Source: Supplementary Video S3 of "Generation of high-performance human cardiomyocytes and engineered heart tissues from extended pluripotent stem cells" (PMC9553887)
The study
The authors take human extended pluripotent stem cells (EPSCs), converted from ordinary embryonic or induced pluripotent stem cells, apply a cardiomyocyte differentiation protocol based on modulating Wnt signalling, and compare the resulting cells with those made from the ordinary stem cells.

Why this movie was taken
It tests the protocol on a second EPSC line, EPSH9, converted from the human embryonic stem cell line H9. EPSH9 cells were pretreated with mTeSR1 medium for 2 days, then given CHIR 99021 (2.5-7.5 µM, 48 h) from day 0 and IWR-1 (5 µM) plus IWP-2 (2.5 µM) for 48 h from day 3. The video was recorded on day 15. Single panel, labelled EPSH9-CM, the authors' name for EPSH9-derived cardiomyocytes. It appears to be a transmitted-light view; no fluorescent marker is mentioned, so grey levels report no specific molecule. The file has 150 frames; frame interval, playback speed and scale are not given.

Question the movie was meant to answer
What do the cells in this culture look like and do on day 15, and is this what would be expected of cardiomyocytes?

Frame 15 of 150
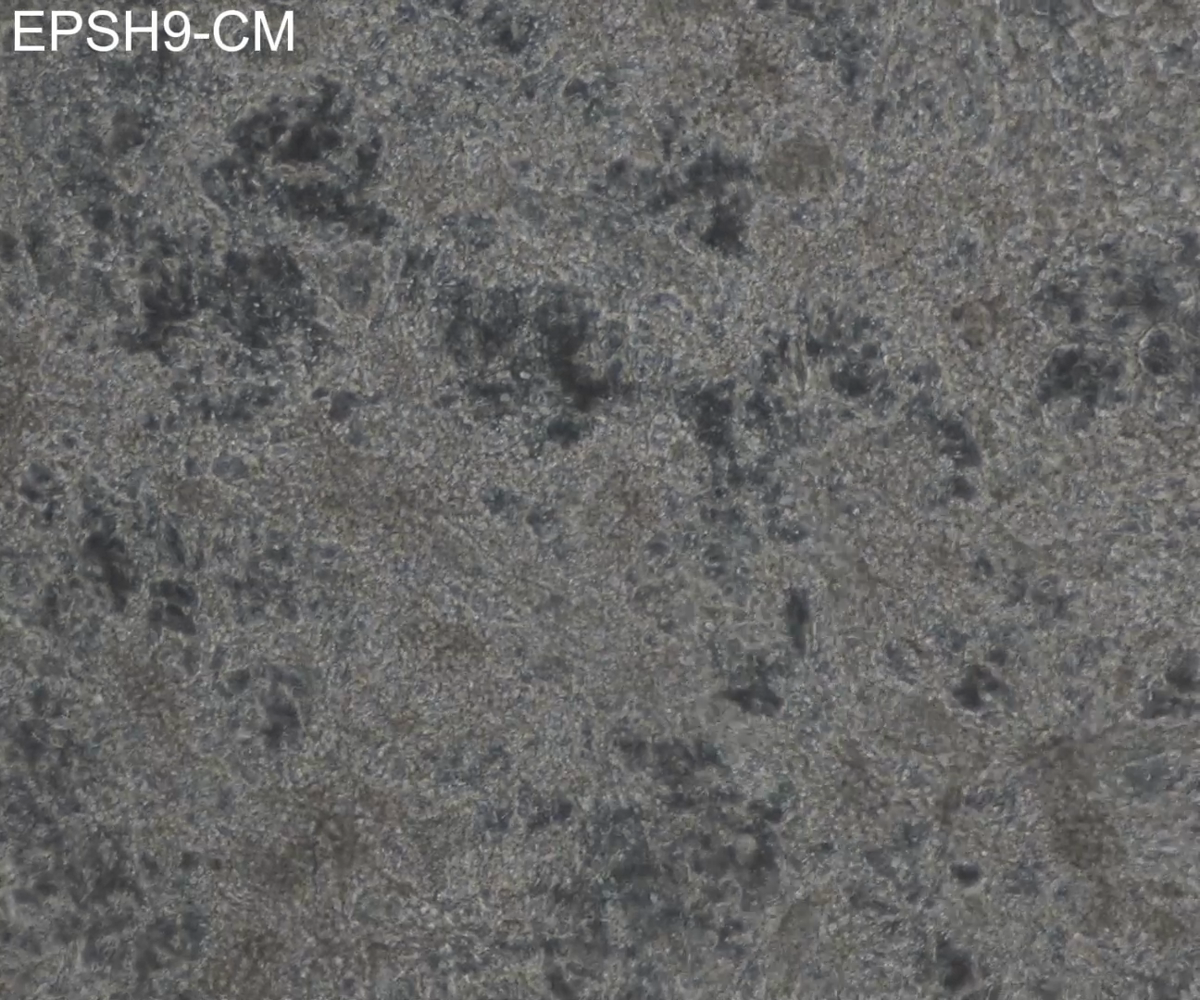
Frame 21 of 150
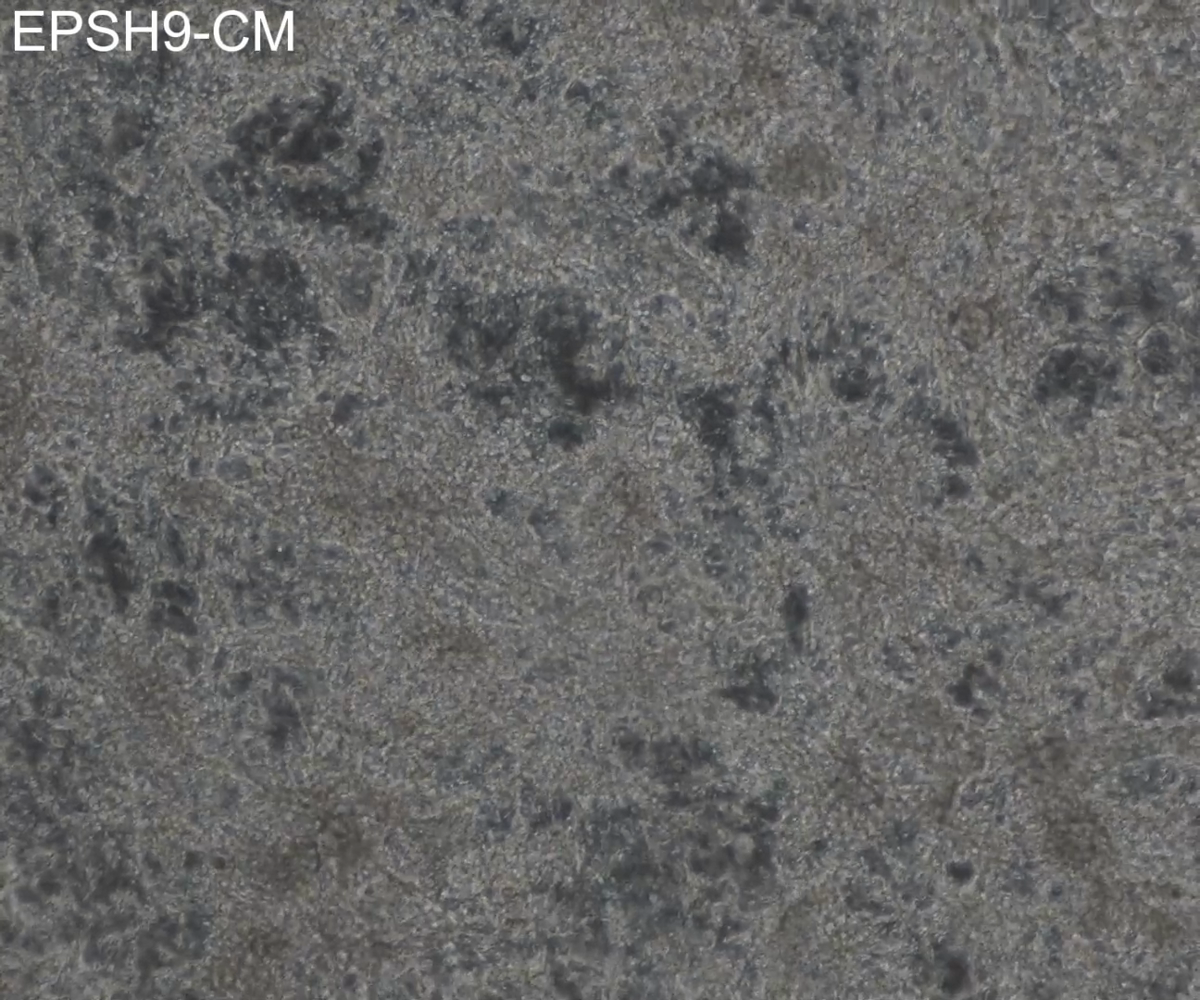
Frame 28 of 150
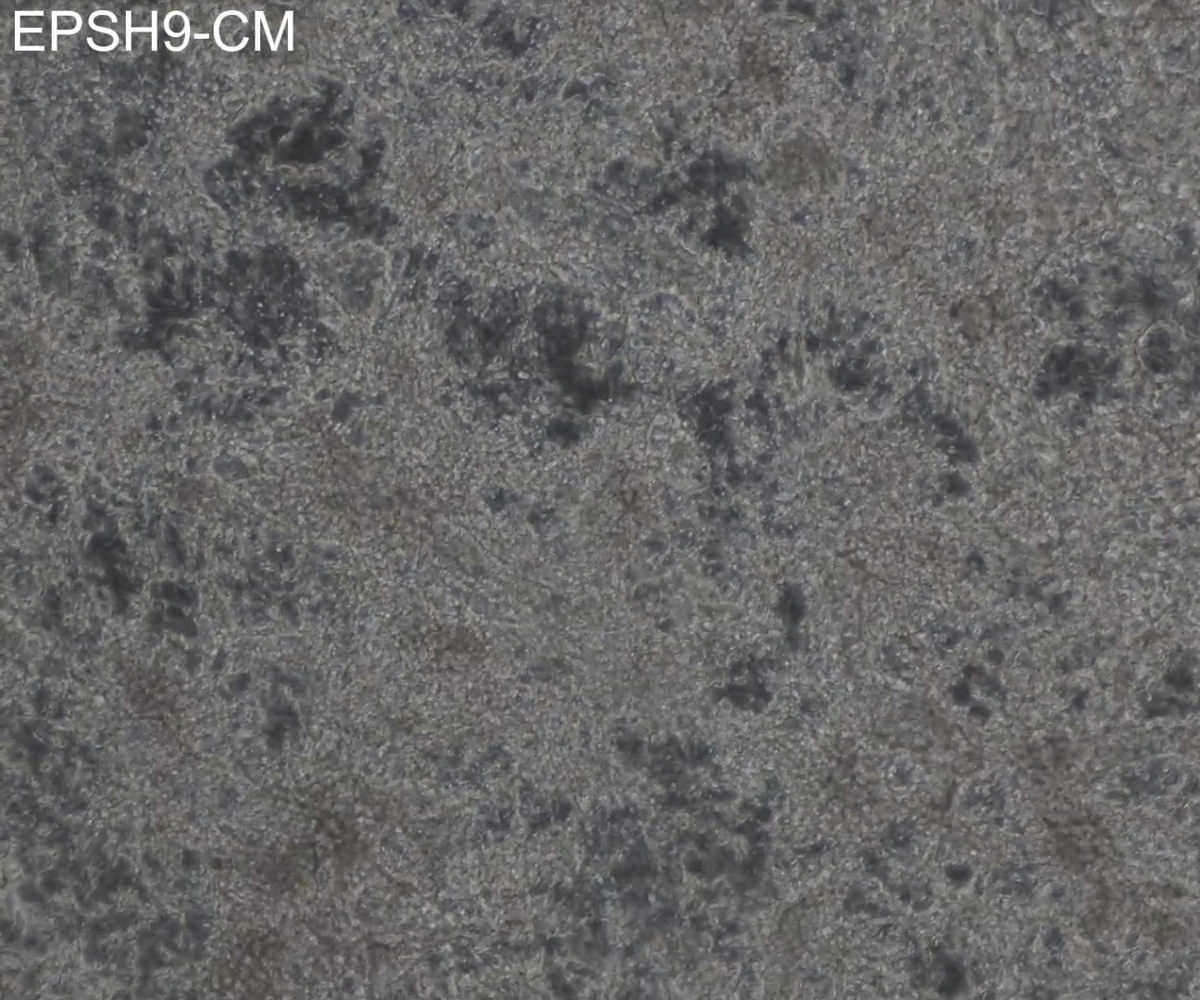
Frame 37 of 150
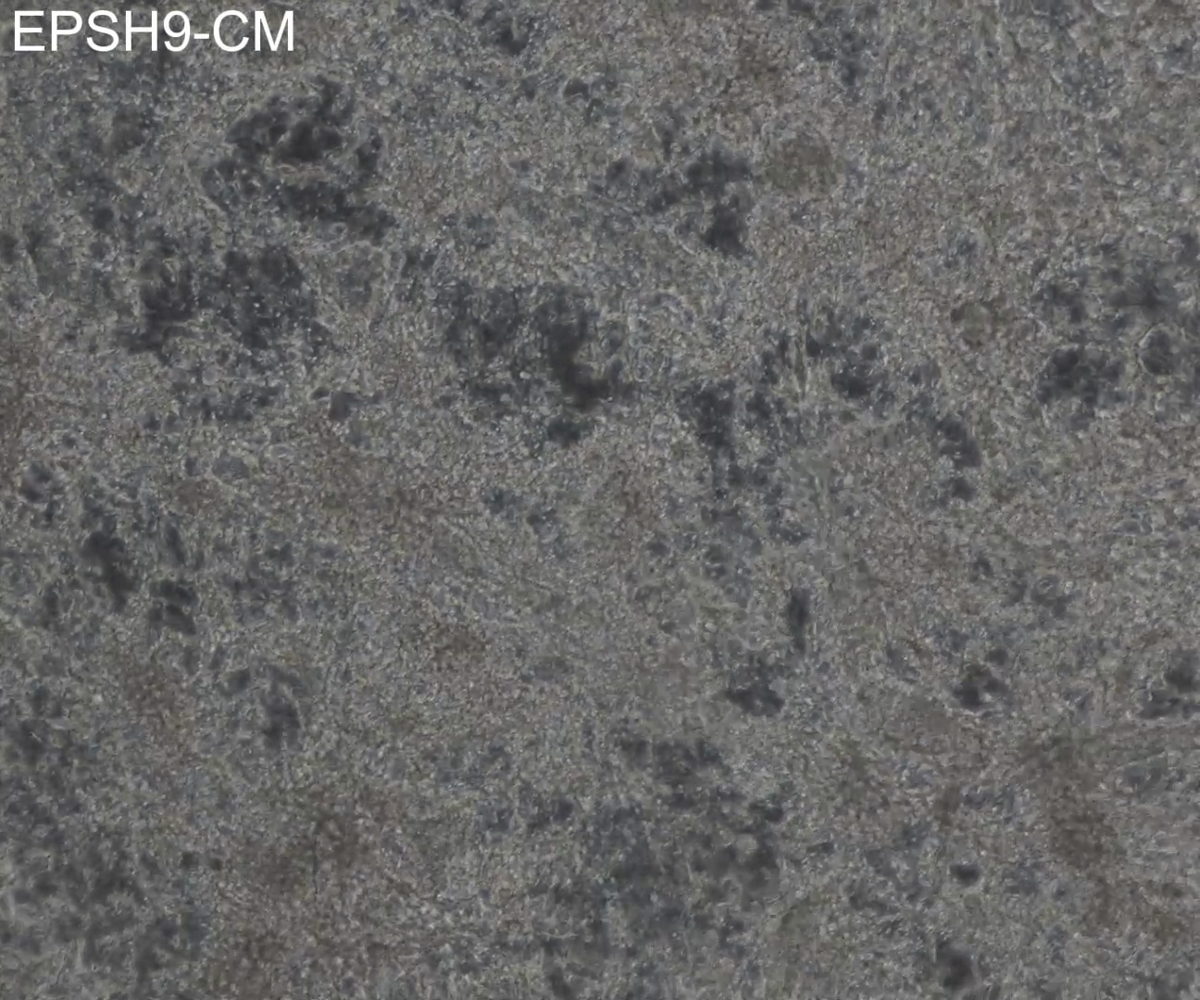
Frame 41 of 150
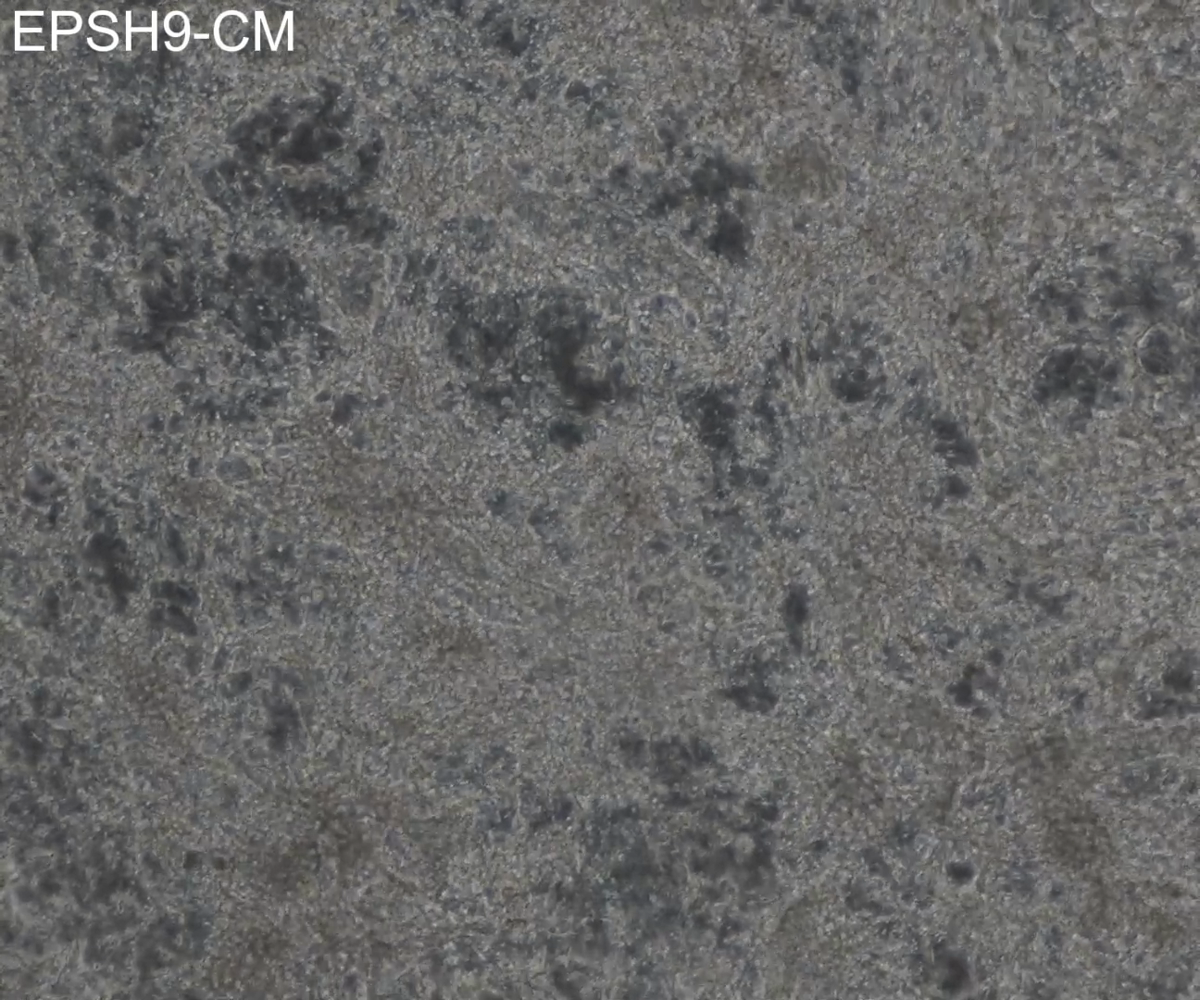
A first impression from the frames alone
Each beat takes about 8 to 11 frames of a roughly 23-frame cycle to cross the field, so the two ends of one sheet work nearly in opposite phase. Seen: the lower right is compact near frames 15, 36, 57, 82, 106 and 128. The upper left clumps reach their inward turning point near 24, 44, 68, 91, 117 and 139, and the upper centre turns in between. Known: a well-coupled cardiomyocyte sheet is excited across a microscope field in a tiny fraction of a beat. Inference: the delay is hard to explain by ordinary conduction. It suggests very weak coupling, a slow intercellular calcium wave, separate groups entrained in a fixed order, or viscoelastic rebound. Day-15 EPSC-derived cells may be contractile before they are well coupled. Scale and frame interval are unknown, so no speed can be given.

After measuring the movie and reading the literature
Beat crosses young heart-cell sheet as slow wave
In all three filmed sheets of young heart cells made from extended stem cells, each beat sweeps across the view in a steady order over a large part of the beat cycle, instead of the whole sheet twitching at once; what carries the wave was not tested.

What is missing comes first: there is no calcium or voltage record, no coupling blocker, no scale and no clock, and my map of local shortening was too patchy to use. What follows is therefore about the order of motion; its cause is inferred.

In the day-15 EPSH9 sheet the layer moves rhythmically every 23.6 frames. On 6 of 6 beats the fast movement came first at the lower right, then right of centre at the top, then at the inner and last at the outer upper left, 7.2 to 10.3 frames after the start. The first reader's 8 to 11 frames is close; this is 0.31 to 0.44 of a cycle, not quite opposite phase. A plane of about 80 px/frame describes the map better than shuffled positions, and a synthetic synchronous sheet gives no gradient. The front is not perfect: about 11 of 117 blocks lie more than 3 frames off, and the displacement-axis fit is only moderate (R 0.65). The time axis is probably uneven, which cannot create a spatial order.

The same kind of ordered delay appears in both other monolayer movies, so in 3 of 3: about 44 px/frame in S1, with a moderate plane fit, and 37 px/frame in S2, with a good one and a fitted delay exceeding one period. The two bundles in S4 move almost without lag, but they may simply carry motion mechanically.

The best explanation, at about 75%, is ordinary excitation spreading slowly through immature tissue. A passive tug from one corner should fade and blunt with distance; amplitude and peak speed do fall by about 20% and the upstroke widens slightly, but this is little, and S2 holds more than one wavelength. Rigid plastic and variable contraction delays can distort local timing and may explain the scatter.

The reader's inference that conduction is an unlikely cause is not established. Young hESC-derived sheets conduct at about 3.5 cm/s at day 18, and the authors map 150 ms of delay across paced two-week EPSC patches at about 2.6 cm/s. Whether these sheets are abnormally slow cannot be told: wavelengths of 1,140 to 1,910 px would be short only if my guessed pixel size is right.

The paper reports no wave in its monolayer videos; text, Fig. 1 and Supplementary Figs S4 to S6 were viewed. Contraction waves seen by transmitted light are already published in iPSC sheets (PMC7511828). New here is only the case: untouched day-15 EPSC-derived sheets, three movies, with no ordinary-stem-cell sheet to compare.

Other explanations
1) Only the lower right is active and the rest is pulled or rebounds (about 7%). For: 20% fall in displacement and peak speed, slight broadening, failed strain map. Against: the fall is small, and S2 spans more than one wavelength. 2) Groups of cells entrained in fixed order (about 6%). For: some blocks off the plane. Against: mostly graded map; steps under 100 px cannot be excluded. 3) Slow intercellular calcium wave without electrical conduction (about 4%). Usual speeds of tens of um/s (general knowledge, not looked up) look too slow, but not testable without clock and scale. 4) Local variation in excitation-contraction delay or tethering on rigid plastic over near-synchronous excitation (about 8% as whole cause, likely as a contributor): PMC9299844, PMC7511828; does not readily give an ordered gradient in 3 of 3 movies. 5) Frame-conversion artefact: does not explain spatial order, since all regions share each frame. Pacemaker versus re-entrant source outside the field: open.

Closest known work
Nearest: PMC7511828 (passages opened): phase-contrast motion vectors with field potentials in hiPSC-CM sheets show contraction and relaxation waves. Same: waves read from transmitted-light motion. Differs: iPSC line, electrical record present, spontaneous contraction began at multiple sites. PMC5339708 (passages opened): spontaneous waves across hESC-CM monolayers, 35 mm/s at day 18 to 120 mm/s at day 28. Same: ordered wave in a young sheet. Differs: electrical and calibrated. PMC9299844 (passages opened): multiphasic contraction on rigid plastic with identical action potentials; bears on rival 4. PMC7210299 (passages opened): calcium mapping of conduction in differentiating, replated hiPSC-CM; no speed found in passages read. PMC9553887 (source, read): conduction in paced EPSC-CM patches. PMC7070090 and PMC7031392: search hits, not opened. Left as new: only that undisturbed day-15 EPSC-derived sheets show such a wave, in 3 movies.

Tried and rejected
Divergence map of contraction: patchy, uninformative. Orienting blocks by velocity skew alone: mixes contraction and relaxation, replaced by sign-free phases. Loop or splice test in S1-S3: no clear spliced repeat, but same-phase frames correlate as well as or better than neighbours, so the test is weak and S2 beats may not be fully independent. S1 and S2 contain near-duplicate frames (97 of 153 and 83 of 150 unique); analysed on unique frames with original time stamps. Scale from grain (about 9 px) and from S4 bundle width (a check against Fig. S5f): a guess, since magnifications may differ, so no cm/s is given. No frame-rate data in the files available.

